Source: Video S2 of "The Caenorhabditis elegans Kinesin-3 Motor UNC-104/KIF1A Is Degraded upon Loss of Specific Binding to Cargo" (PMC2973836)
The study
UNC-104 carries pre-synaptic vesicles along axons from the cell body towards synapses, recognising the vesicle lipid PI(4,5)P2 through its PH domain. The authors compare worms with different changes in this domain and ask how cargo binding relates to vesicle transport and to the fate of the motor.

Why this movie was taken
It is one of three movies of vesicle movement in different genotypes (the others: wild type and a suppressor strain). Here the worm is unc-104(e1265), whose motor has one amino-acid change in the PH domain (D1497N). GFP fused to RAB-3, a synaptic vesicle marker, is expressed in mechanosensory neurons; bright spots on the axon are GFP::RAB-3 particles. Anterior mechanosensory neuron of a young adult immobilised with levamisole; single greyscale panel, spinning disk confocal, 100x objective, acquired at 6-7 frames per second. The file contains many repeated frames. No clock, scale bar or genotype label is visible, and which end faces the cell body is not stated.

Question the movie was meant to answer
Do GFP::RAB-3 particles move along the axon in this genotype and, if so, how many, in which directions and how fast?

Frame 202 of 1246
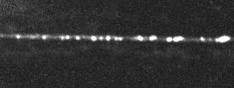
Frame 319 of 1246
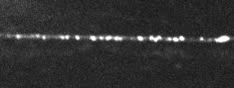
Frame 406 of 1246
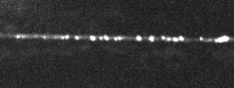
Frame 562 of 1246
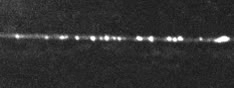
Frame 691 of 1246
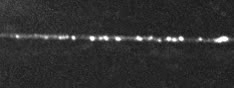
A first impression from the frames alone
A RAB-3 unit probably enters a parked spot from one side, waits about 300 frames, then leaves the way it came on the same lateral side. By frames 250-321 a unit leaves the three-unit group, travels away from the largest cluster along one edge of the axon, and joins the compact spot. That spot then carries a bulge on the same edge (356-641). From about 672 a unit emerges on that edge and returns toward the group. The notes treat the arrival and the departure as separate events. If they are one vesicle, it reversed without changing lateral track, so the track would not set direction. A same-track switch between UNC-104 and dynein, or weak UNC-104 engagement letting the other motor win, would fit. The arrival, bulge and departure are visible; the shared identity is inferred.

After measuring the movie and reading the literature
A vesicle parks, then backs out, same side
In a worm with a weakened vesicle motor, one fluorescent particle moved along one edge of a nerve fibre, stopped beside a parked particle for about 14 seconds and very probably went back the way it came along the same edge; similar reversals occur in the normal and suppressor worms, so this looks like ordinary two-way transport.

No test that would settle the mechanism can be run here: microtubules and dynein are unlabelled, no particle is photo-marked, and one e1265 movie gives one event. What follows concerns that event.

The first reader suspected that one RAB-3 particle entered a parked spot, waited, and left by the way it came on the same side. The pixels support this. A kymograph just below the axon midline shows one unbroken line: from the three-unit group at about frame 220 to the compact spot by 335-340, vertical until about 667, then back past the group. Inward, it slides past another particle on the opposite side, and both stay resolved. Fits put it 2 px below the resident spot on arrival, in 16 of 16 sampled wait frames, and on departure. At matched positions the return lies 0.2-0.5 px lower, of which stage drift explains 0.16-0.34.

Identity across the 13-16 s wait is inferred. The lower half of the spot rises from 61 to 128 grey levels on arrival, is never below 109 in 90 images, and returns to 62 on departure; no bright unit approaches on that side, although the same measurement sees the unit itself. Brightness falls to 0.73-0.79, against 0.80-0.82 bleaching in the least saturated spots. Against this reading, pixels are clipped, a neighbour is equally bright, the slot does not fade while parked, and box-sum steps are unequal. I put one particle at about 0.88.

The return is twice as fast as the approach, and the paper's e1265 speeds are slower anterograde than retrograde. A kinesin leg then a dynein leg is plausible, but orientation is unlabelled. For this one unit the side did not set direction. The wider claim is thin: the other leftward runs fitted lie too near the midline to assign a side. A 2 px offset identifies a side of a bundle, not a microtubule (compare).

Reversal is not special to the mutant. I tracked one in wild type and one in the suppressor, which retraced its path to about 0.2 px. Only the e1265 reversal included a long park, 1 of 3, and rates were not compared, so a role for weak UNC-104 binding is untested.

In the text and figures examined, the paper reports flux and velocity but not reversals or side. Reversal after pausing is known for this cargo in C. elegans, and kinesin-3 plus dynein suffice in vitro. What remains is one well-resolved case of known two-way transport.

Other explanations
1. Two particles swap inside the spot (about 0.09). For: sub-diffraction, partly saturated, equally bright neighbour, uneven box-sum steps. Against: the lower slot starts and ends at baseline, no bright unit approaches on that side, the resident stays on the upper side.
2. Swap with the crossing particle at frames 292-313 (about 0.03). Against: both positions stay resolved, and the left-moving unit continues leftward.
3. Drift, splice or duplicate-frame artefact (<0.01). Against: neighbours stay put, y drift 0.16-0.34 px is far below the 2 px offset, duplicates are regular.
4. Reversal caused by e1265 (about 0.1; untested). Against: one reversal each in wild type and suppressor. For: only the e1265 one had a long park.
5. Same microtubule or a neighbour in the same half of the bundle: cannot tell.

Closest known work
Nearest: PMC7873188 (opened): synaptic vesicle precursors in C. elegans axons pause and sometimes reverse at microtubule ends (fraction about 0.05 or less) and elsewhere, and fluorescence cannot tell which microtubule a vesicle is on. Same: cargo, pause then reversal. Differs: motor neurons, no lateral position. Left as new: only that lateral side was kept through a long park, in one particle.
PMC10662051 (opened): dynein plus kinesin-3 vesicles run, pause and reverse in vitro without regulators. Same: mechanism; differs: in vitro, KIF16B.
PMC5482975 (opened): endolysosomes pass, pause, switch or reverse at microtubule crossings and shift off-axis. Differs: cargo and cell.
PMC4199485 (opened): GFP-RAB-3 pausing and flux in PLM; no reversals in passages found.
PMC2973836 (source, opened): flux and velocity.
PMC9005198, PMC8659337: search results only, not opened.

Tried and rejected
Raw fluxes fell 21-27%, which would meet the stated refutation; saturated reference spots implied only 6-11% bleaching, the least saturated ones 18-20%, which removes most of the gap. Equal steps in the lower slot (66 up, 66 down) are not a clean conservation test: bleaching should have made the second smaller, and box sums are unequal. My earlier statement that the upper side carries leftward particles was dropped after midline fits. Fig 4E could not be matched to this movie. One script failed on blank edge columns and was rerun. No absolute speeds: pixel size unknown.

